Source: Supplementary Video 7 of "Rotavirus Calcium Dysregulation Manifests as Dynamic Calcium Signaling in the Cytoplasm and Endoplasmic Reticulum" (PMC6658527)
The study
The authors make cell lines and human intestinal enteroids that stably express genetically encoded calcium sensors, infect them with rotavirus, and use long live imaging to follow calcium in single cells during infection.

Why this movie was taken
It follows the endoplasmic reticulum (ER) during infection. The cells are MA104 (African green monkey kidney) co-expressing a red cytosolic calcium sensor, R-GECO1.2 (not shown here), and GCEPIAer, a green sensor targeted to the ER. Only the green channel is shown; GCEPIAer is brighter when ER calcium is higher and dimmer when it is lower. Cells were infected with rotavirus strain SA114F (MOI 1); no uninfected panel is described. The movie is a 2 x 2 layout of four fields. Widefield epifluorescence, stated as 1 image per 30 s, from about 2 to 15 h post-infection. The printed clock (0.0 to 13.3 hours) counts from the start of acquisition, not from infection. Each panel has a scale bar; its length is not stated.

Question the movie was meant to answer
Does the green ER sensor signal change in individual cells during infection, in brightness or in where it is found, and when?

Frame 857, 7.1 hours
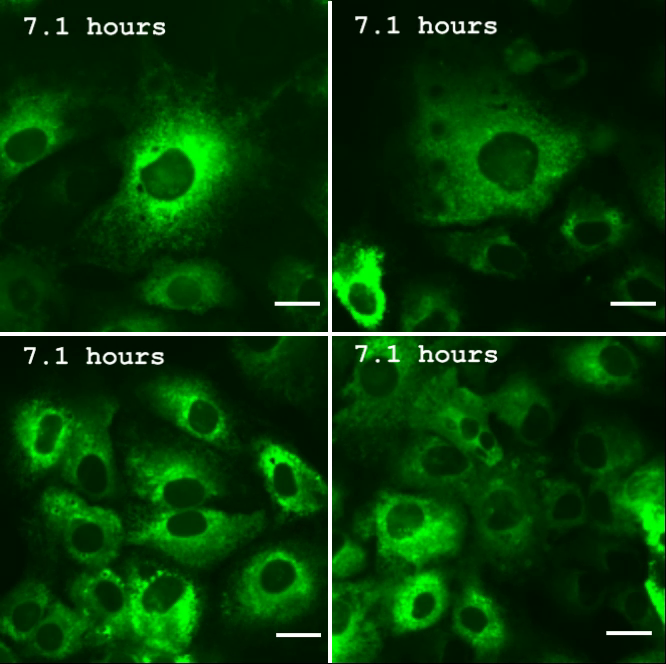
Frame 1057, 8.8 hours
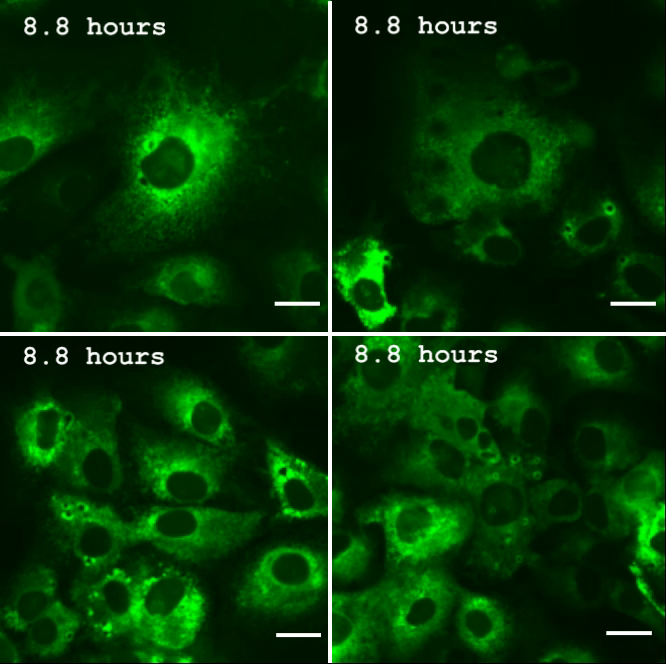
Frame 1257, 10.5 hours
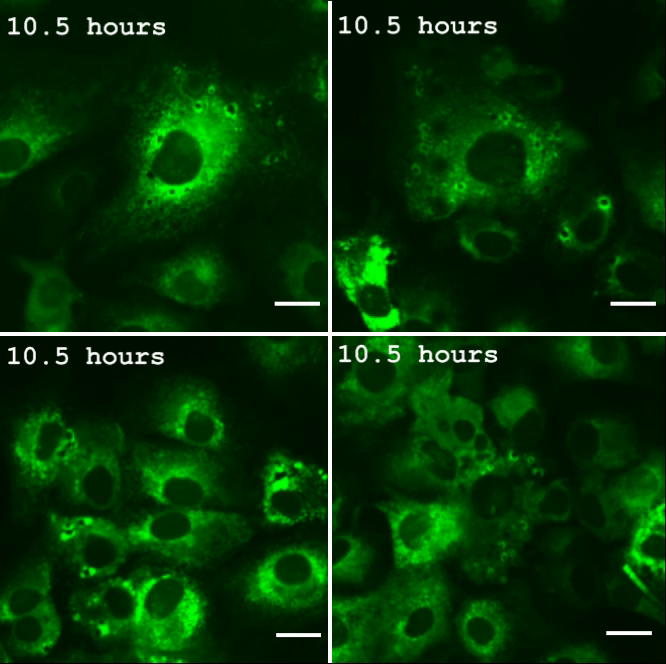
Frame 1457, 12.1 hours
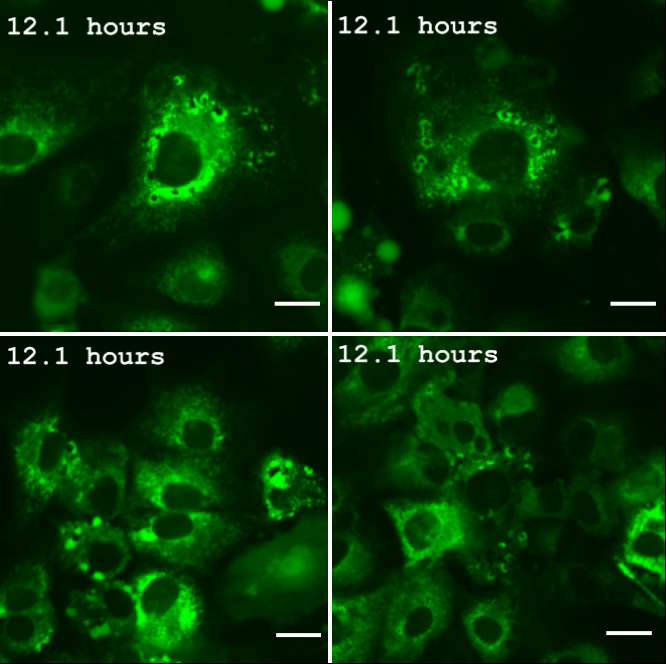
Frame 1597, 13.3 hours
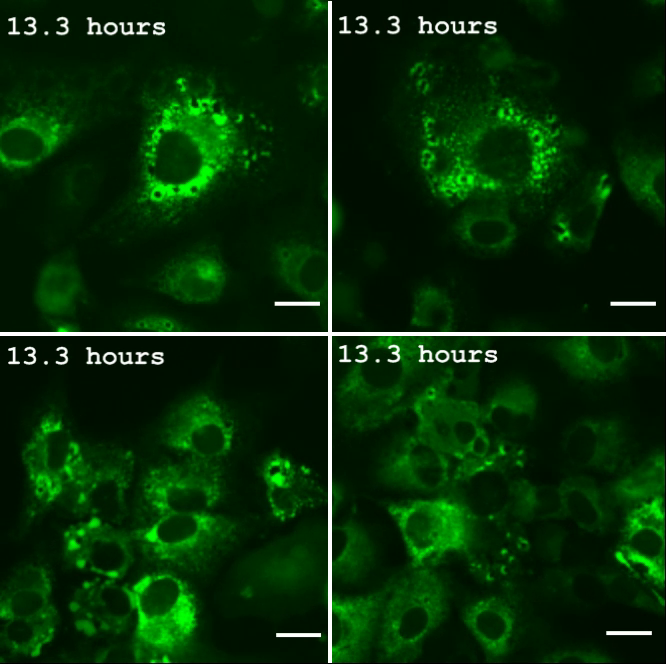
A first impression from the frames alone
Ring-shaped ER subcompartment stays bright while the surrounding reticular ER fades: could the rings hold their own calcium?. Seen: from about 9-10 h GCEPIAer concentrates in rings and C-shaped curls, and by 12-13.3 h these are the brightest structures while the ER between them, and the haze over the isolated cell's nucleus, is dimmer. In the crowded cell almost only dots and rings remain around a ghost-like nucleus. Known: the rotavirus outer protein VP7 needs calcium to trimerise and assemble in the ER, which is hard to reconcile with a drained ER. Inference: rings could be a calcium-retaining or preferentially refilled pocket of ER used for assembly, while bulk ER drains. Simple crowding of membrane and sensor would look the same.

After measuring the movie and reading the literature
Bright ER rings usually dim with the network
In one movie of rotavirus-infected cells, the bright rings of endoplasmic reticulum around likely virus factories dimmed along with the rest of that network in most sudden calcium-release events that could be judged, which argues against, but does not rule out, rings that hold their own calcium.

First, the limits. The decisive tests (a calcium-insensitive ER marker, emptying the store late) cannot be run on this movie, and the one test that can be run did not give a usable answer in the second movie. There, 13 events looked coupled, 14 retention-like and 27 unclear, with very large noise.

The rings themselves are real. In all three named cells the ER sensor gathers into rings and C-shapes from about 9-10 h on the clock. In the flat cell the brightest pixels rise from 117 to 203 while the network slips from 33 to 30 and total signal hardly changes, as expected if sensor and membrane are gathered together. Ring clusters appear in both infected panels of Video 6 and not in its mock panel.

The idea under test is that rings keep calcium while the rest drains. Infected cells release ER calcium in sudden episodes, visible as one cell dimming beside an unchanged neighbour. Rings that kept their calcium should then stand out more. In the four cells with clear rings, 6 of 9 episodes showed ring contrast falling with the network, 2 looked like retention and 1 was unclear; across all nine windows the count was 15, 3 and 8 of 26. The strongest case is the small cell at frame 1381: its large ring fell 34.6% and its curls 37.4%, against 29.1% and 32.0% in two parts of the cell without rings, while a ring-free neighbour stayed at 0.98. The flat cell fell about 7% in rings and network alike.

Some measurements go the other way. The ghost cell at frame 1228 behaved as retention predicts, and that survived a saturation check. The flat cell at 1138 leaned that way within noise. The isolated cell at 1546 looked like retention until saturated pixels were masked, a step taken afterwards. Apart from the two cells with large dips, the evidence rests on dips of 4-7%.

So, seen: in most judgeable episodes of this movie, rings dim with the network. Untested: whether their lumen is continuous with it, whether extra sensor explains their brightness, and whether their resting calcium is higher.

The source paper reports these rings, shows NSP2 in them (Fig. 7D-F), and itself proposes that calcium may be sequestered there apart from the rest of the ER. The submitted finding is therefore already printed. What is left is a small, one-movie test that leans against that proposal without settling it.

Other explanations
1. Rings retain calcium through release: FOR, 2 of 9 events in clear-ring cells and 1 further event in the blob cell; the ghost cell at 1228 survives the saturation check; rings brighten as network fades; VP7 needs calcium. AGAINST, 6 of 9 coupled, including the only large dip in a clear-ring cell. About 0.08 in general; it could hold in single cells such as the ghost cell.
2. Rings with higher resting calcium or preferential refilling, but coupled to release: FOR, absolute ring brightening with no ratiometric control. AGAINST, similar fractional dips do not suggest a nearer-saturated sensor (inference); after 1381 the small cell's bright-mask mean stayed at 0.78 while network median returned to about 0.90, but ring contrast rose to about 0.8 and the ring changed shape, so refilling is undecided. About 0.1.
3. Optical or display artefact: FOR, black-level clipping, bleaching, and saturation that did change one verdict; a frame-difference jump at 1195-1201 weakens the 1201 event. AGAINST, resolved rings in many cells, not seen in mock, and dips limited to single cells. Under 0.05.
4. Dying-cell ER fragmentation: FOR, neighbours lyse around 1399-1414. AGAINST, ring cells persist for hours, and the paper finds NSP2 in the structures. Under 0.05.

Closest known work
Nearest: PMC6658527, the source (opened): same rings, same movie and the same calcium-sequestration hypothesis, left untested. Left as new: only the ring-versus-network comparison during release events, in one movie. PMC6692110 (opened, passages): VP7 forms the outermost ring around viroplasms in rotavirus-infected MA104 cells; same geometry, fixed cells, no calcium. PMC11740935 (opened, passages): NSP4 releases ER calcium and reaches an autophagosome-like compartment at viroplasms; no calcium measured there in the passages read. PMC10790754 (opened, passages): same membrane model and calcium waves; no ring calcium in the passages read. PMC6083906 (abstract only): reovirus remodels ER. PMC6258952 (abstract only): calcium loss from virions during entry. Searches 18-21, 26, 27 showed no direct test; they cover open titles and abstracts only.

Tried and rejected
Video 6 repeat: undecided, with impossible contrast values such as -97% and +22%, i.e. movement and noise. Late ring-network correlation: output cut off, not used. Memory failure rerun. Lower-left ring cell at 1564 looked like retention (-3.0/-8.7/-2.3); a tighter window gave -2.1/-7.1/-1.3 with CI -8.6 to 7.1, unclear. Left cell (1321, 1381) counted coupled, but its bright structures are not clear rings in the pictures. Blob cell structures are swollen, partly clipped blobs. Very bright lower cell at 1402: contrast null SD 10.8. Small cell at 1327: network did not dip. Flat cell at 1138: contrast -2.5, CI -4.4 to -0.5, against -1.7 for retention and -5.3 network, leaning to retention but with null SD 3.0; it did not pass the a check event filter. Upper-middle cell at 1564 (-35.4/-30.9/-36.0) is strong but its bright parts are perinuclear patches. Events were sampled every 1.5 min (every third frame decoded). Thresholds and windows were chosen by me after viewing the movie.

